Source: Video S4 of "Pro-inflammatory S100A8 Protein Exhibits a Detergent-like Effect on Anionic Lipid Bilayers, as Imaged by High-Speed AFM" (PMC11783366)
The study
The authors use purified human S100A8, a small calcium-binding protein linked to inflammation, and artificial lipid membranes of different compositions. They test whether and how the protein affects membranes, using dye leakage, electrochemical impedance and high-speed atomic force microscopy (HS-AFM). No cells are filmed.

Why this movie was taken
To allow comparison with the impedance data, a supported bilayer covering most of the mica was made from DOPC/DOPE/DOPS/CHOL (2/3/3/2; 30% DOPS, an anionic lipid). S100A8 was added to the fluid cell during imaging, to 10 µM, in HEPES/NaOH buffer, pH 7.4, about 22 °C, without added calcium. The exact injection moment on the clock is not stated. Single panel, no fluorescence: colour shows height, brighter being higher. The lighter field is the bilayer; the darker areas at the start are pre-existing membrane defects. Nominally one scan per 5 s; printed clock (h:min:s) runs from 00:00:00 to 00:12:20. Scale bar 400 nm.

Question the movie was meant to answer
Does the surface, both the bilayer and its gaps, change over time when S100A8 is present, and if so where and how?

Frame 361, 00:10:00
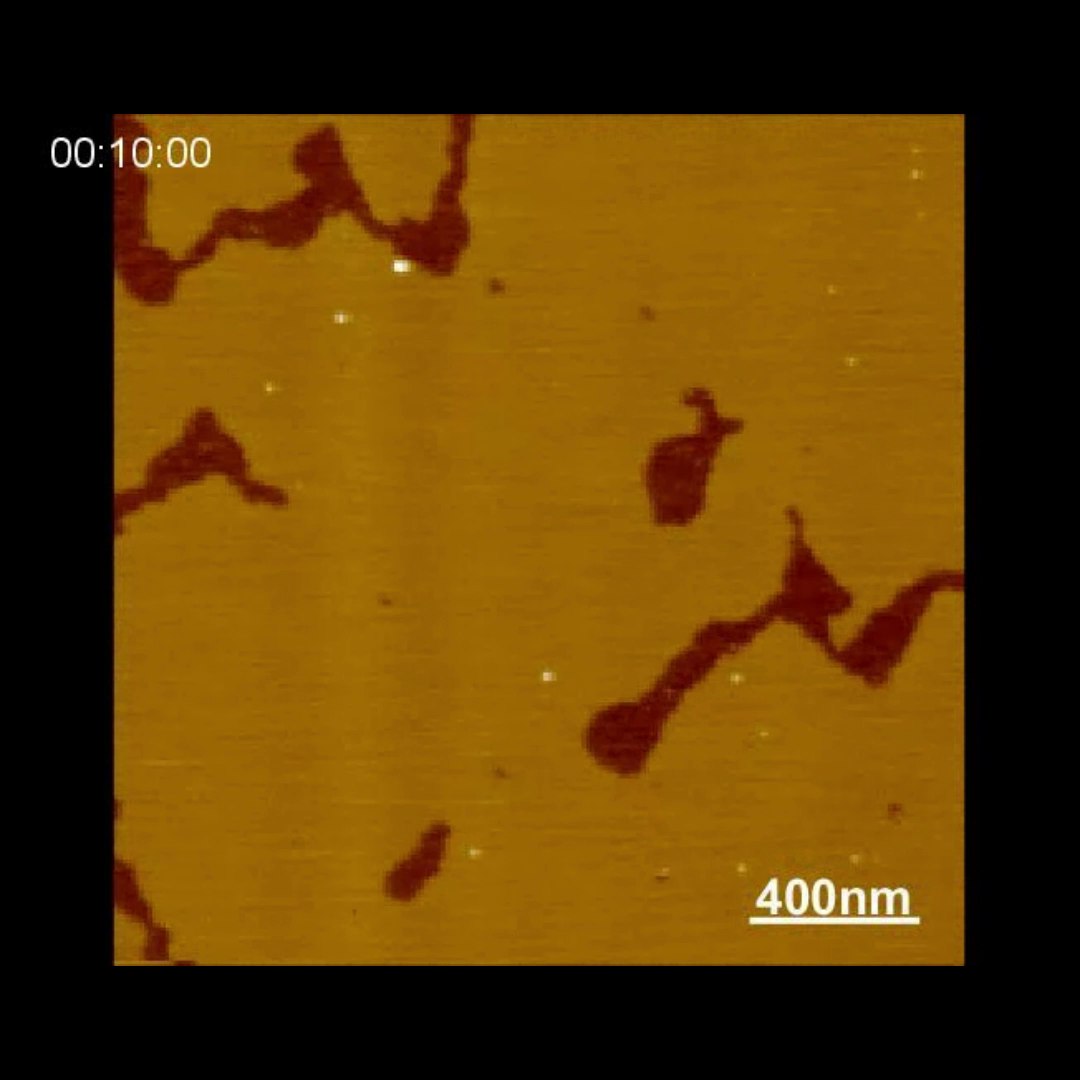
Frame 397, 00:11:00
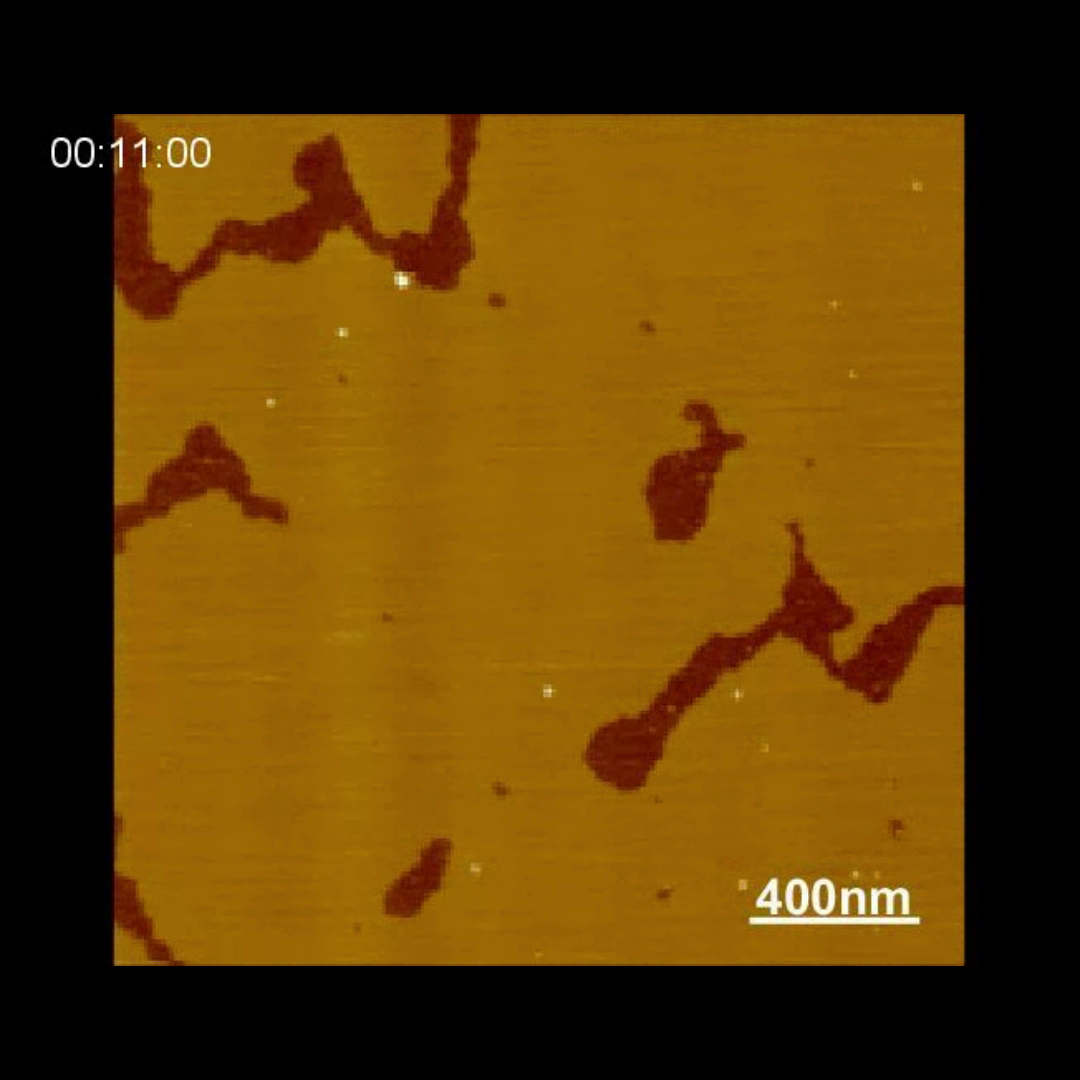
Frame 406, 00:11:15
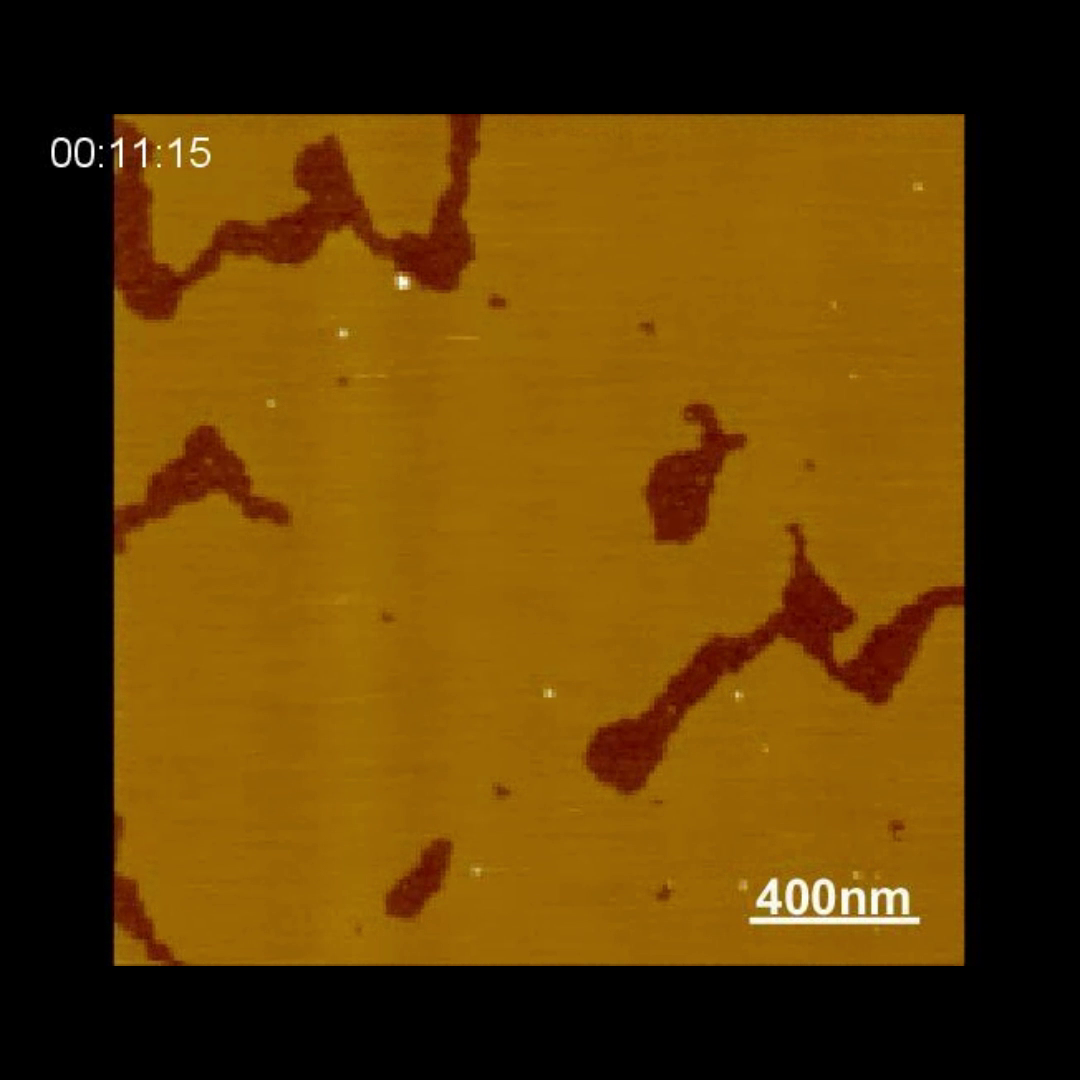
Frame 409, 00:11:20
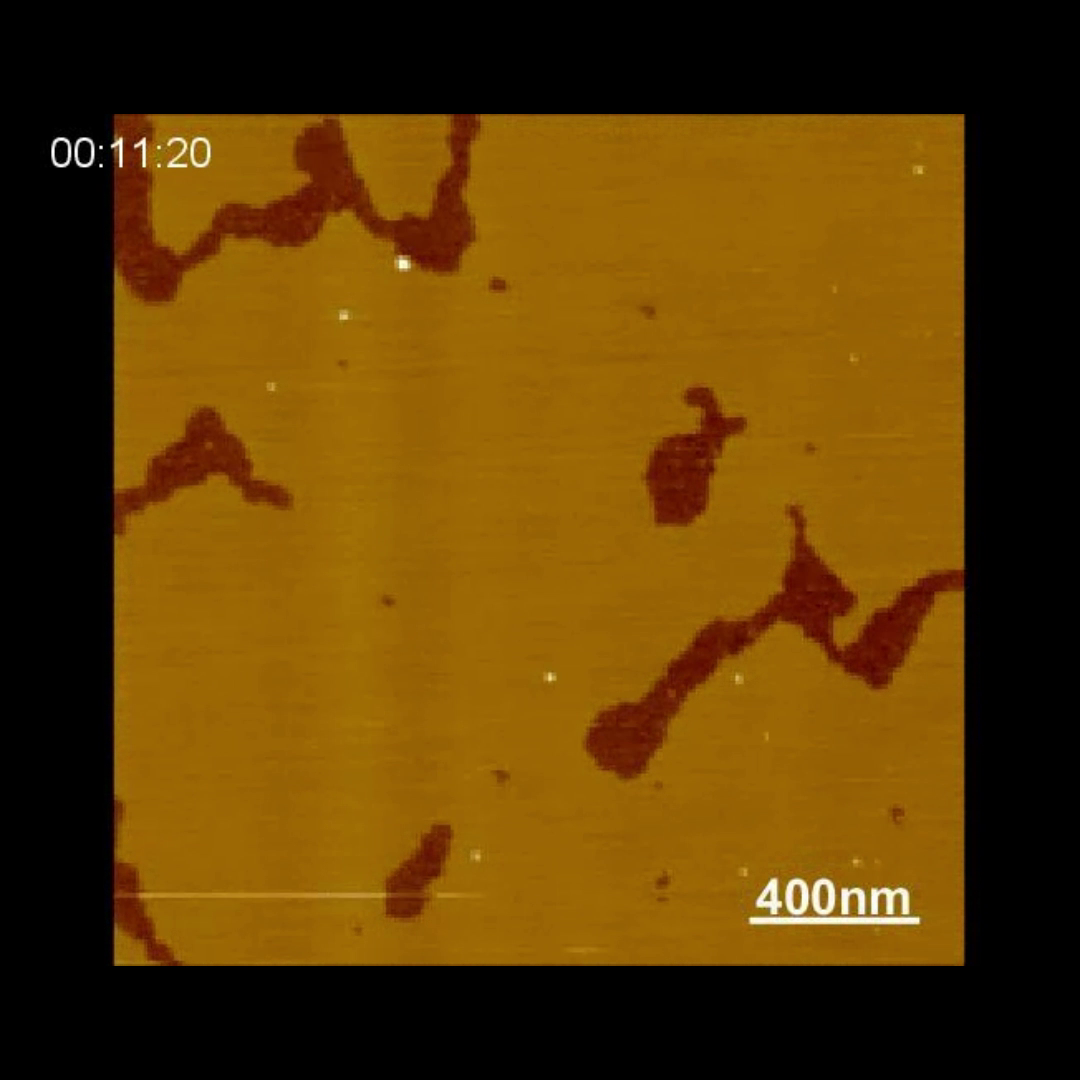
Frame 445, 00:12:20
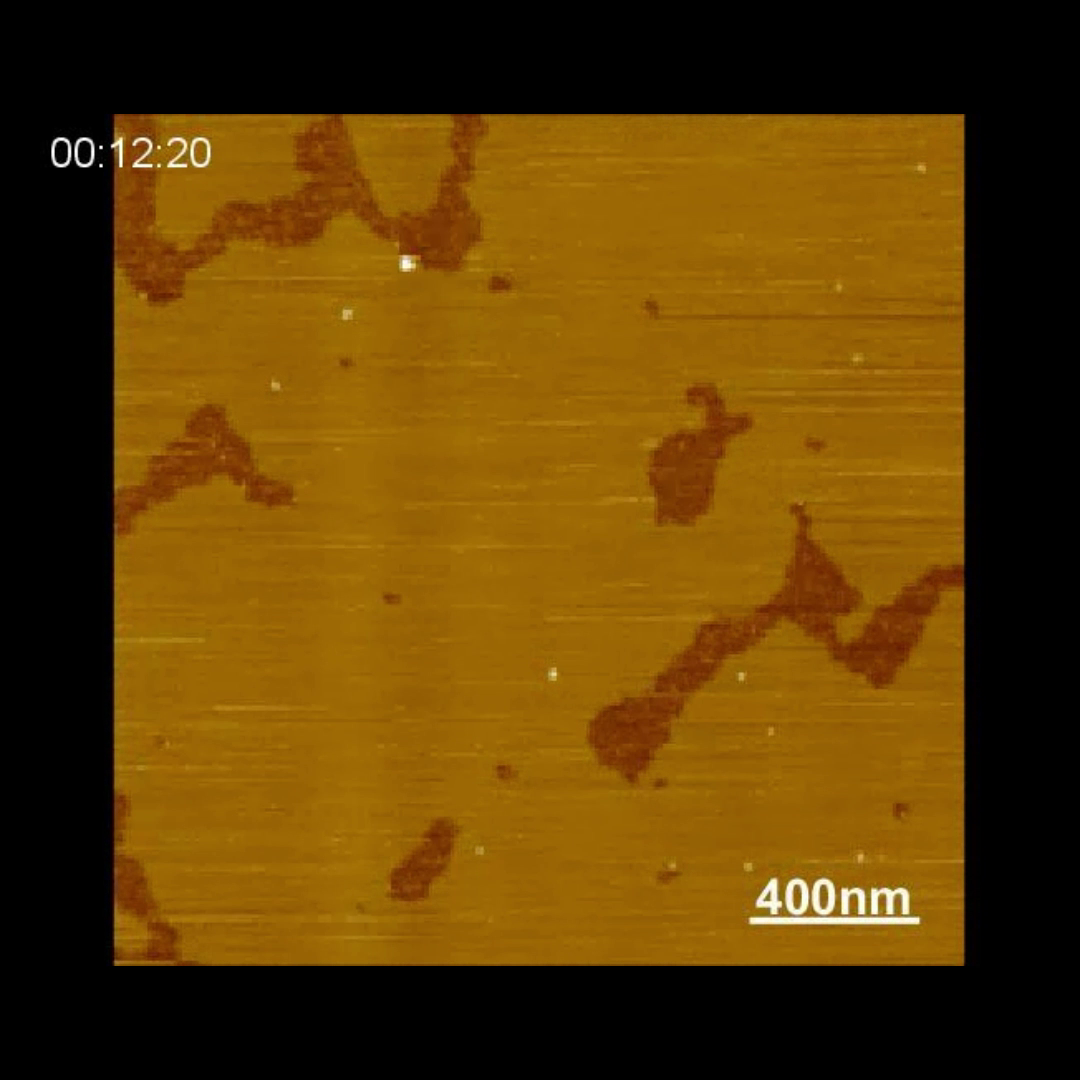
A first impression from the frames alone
Tiny pits become more distinct while the large gaps become shallower. Seen: from about 00:10:30 the pit beside the isolated gap and those near the uppermost gap gain contrast, while every large gap loses it. At the end the pits look about as deep as the partly filled gaps. Inference: a blunter tip, a lighter force or a display change should weaken pits as well, so the opposite trends support real floor filling. They also suggest that pits are deepening or widening through the sheet during the filling phase, or that they exclude the molecule filling the large gaps. This links to the impedance question, because small defects can dominate leakage.

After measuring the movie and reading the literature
Some tiny membrane pits deepen while gaps fill
While the larger gaps in an artificial membrane fill in, four of ten tiny pits end up deeper, three end up shallower and three stay the same, which fits small holes that go on widening rather than holes that escape the filling.

The first reader saw tiny pits gain contrast while the large gaps lost it, and inferred real filling with pits that deepen, widen or exclude the filler. What is missing comes first: there is no protein-free movie of this membrane, so neither protein nor scanning can be named as the cause of pit growth, and pits are close to the resolution limit.

The gaps do become shallower, from 123 units at 7-7.7 min to 53 at the end. The pits do not behave as one group. Comparing 9.0-9.6 min with the last scans, 4 of 10 are deeper (5, 6, 8, 9), 3 are shallower (1, 3, 4) and 3 are unchanged (2, 7, 12). The pit beside the isolated gap (pit 5) fits the description; of those near the uppermost gap, pit 9 does and pit 1 does not.

Some of the gain from 10:10 is only recovery. After the field was repositioned at 9:45-9:55, all ten pits and the gap rims briefly lost contrast. After 11:00, 5 of 10 still rise, at steady relative rim sharpness and speck height. Growth itself is old: it runs from the first minute.

Exclusion of the filler is not needed. The three deepest pits become shallower, and no pit is on average deeper than the filled gaps; one reading in 50 is. With the published 24 nm tip, a simulated narrow pit hardly registers its floor, and a fixed-radius pit never deepens over a rising floor; widening does it. Widening is seen in 8 of 9 pits at a fixed contour. At half depth it is small in 5 of 9, including three that deepen, so deepening without widening cannot be excluded for those. Only pits 1 and 4 clearly fall at 8.0-9.7 min, and several others rise slightly. I put widening plus tip access at about 65%.

The paper has the substance. Figure 6 numbers these pits, Tables S1 and S2 list their widening and deepening, with no net depth change for pits 1 and 4, and the text reports accumulation on mica and warns about tip convolution. Its three time points leave out the rise and fall of the deepest pits and the imaging dip. Related work shows peptide-enlarged pits and defects that become shallower. The other three movies have no comparable pits.

For impedance, apparent depth of such pits should not be read as true depth; number and radius are safer.

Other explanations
Imaging change (tip, force, feedback) alone: about 15%. For: the shared dip and recovery in all ten pits around 10.1 min; at 8.0-9.7 min depth of pits 2, 7, 8 (and nearly 5) follows rim slope; a late rise in relative sharpness from 0.233 to 0.261. Against: mean speck height is flat after 10.5 min (65, 66, 64, 66, 66), specks do not narrow consistently, relative rim sharpness does not rise between 10.6-11.2 and 12.0-12.3 min (0.263, 0.261) while pits 5, 6, 8, 9 deepen by 8-12 units, and 3 of 10 pits end shallower.
Vertical deepening of shallow dents without widening: about 12%. For: pits 6, 8 and 9 deepen with little half-depth widening. Against: fixed-contour radius of all three rises; below resolution the two cannot be separated.
Pits exclude the filling molecule: about 8%. For: 4 of 10 end deeper. Against: 3 of 10, the deepest ones, end shallower, and 0 of 10 end deeper than the filled gaps. Small pits whose floors the tip never reaches carry no information either way.
Damage by scanning is a possible cause of the widening and cannot be excluded without a protein-free movie.

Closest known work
Nearest: PMC11783366, the source (passages, Figures 4-6 and SI opened): same pits, widening, deepening and mica accumulation. Left over: the continuous time course and the split of 4 deeper, 3 shallower, 3 unchanged during filling.
PMC12735085 (passages read): Pep-1 on POPC/30% POPS patches; holes often start at pre-existing pits and expand with dose. Differs: peptide, raised rims, dose steps.
PMC8465339 (passages read): alamethicin and indolicidin on PC; defects expand, and elsewhere 5 nm defects become 4 then 3 nm deep. Differs: no opposite trends side by side.
PMC7725780 and PMC10672887: seen in searches only, not opened.

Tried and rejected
Effective area (pit volume over gap depth) rises late, but cannot separate exclusion from better tip access. Edge 20-80% width failed, all NaN; rim slope used instead. The claim of my first draft that large pits fall at the same pace as the gaps was too wide: 2 of 10 do so, and pit 1 loses proportionally more than the gaps (96 to 72 against 123 to 110). Late decoupling of pit and gap edges: contour-dependent, not upheld. Scan-direction smear: some late pits are longer in x (pit 5, 16 by 10 px), which remains a caution; pits 1 and 7 grow in y too and specks do not lengthen in x. Repeated frames: one per scan used. Colour floor: gap floor keeps a spread of red values below zero green, so a red extension was used; early gap depths depend on it.

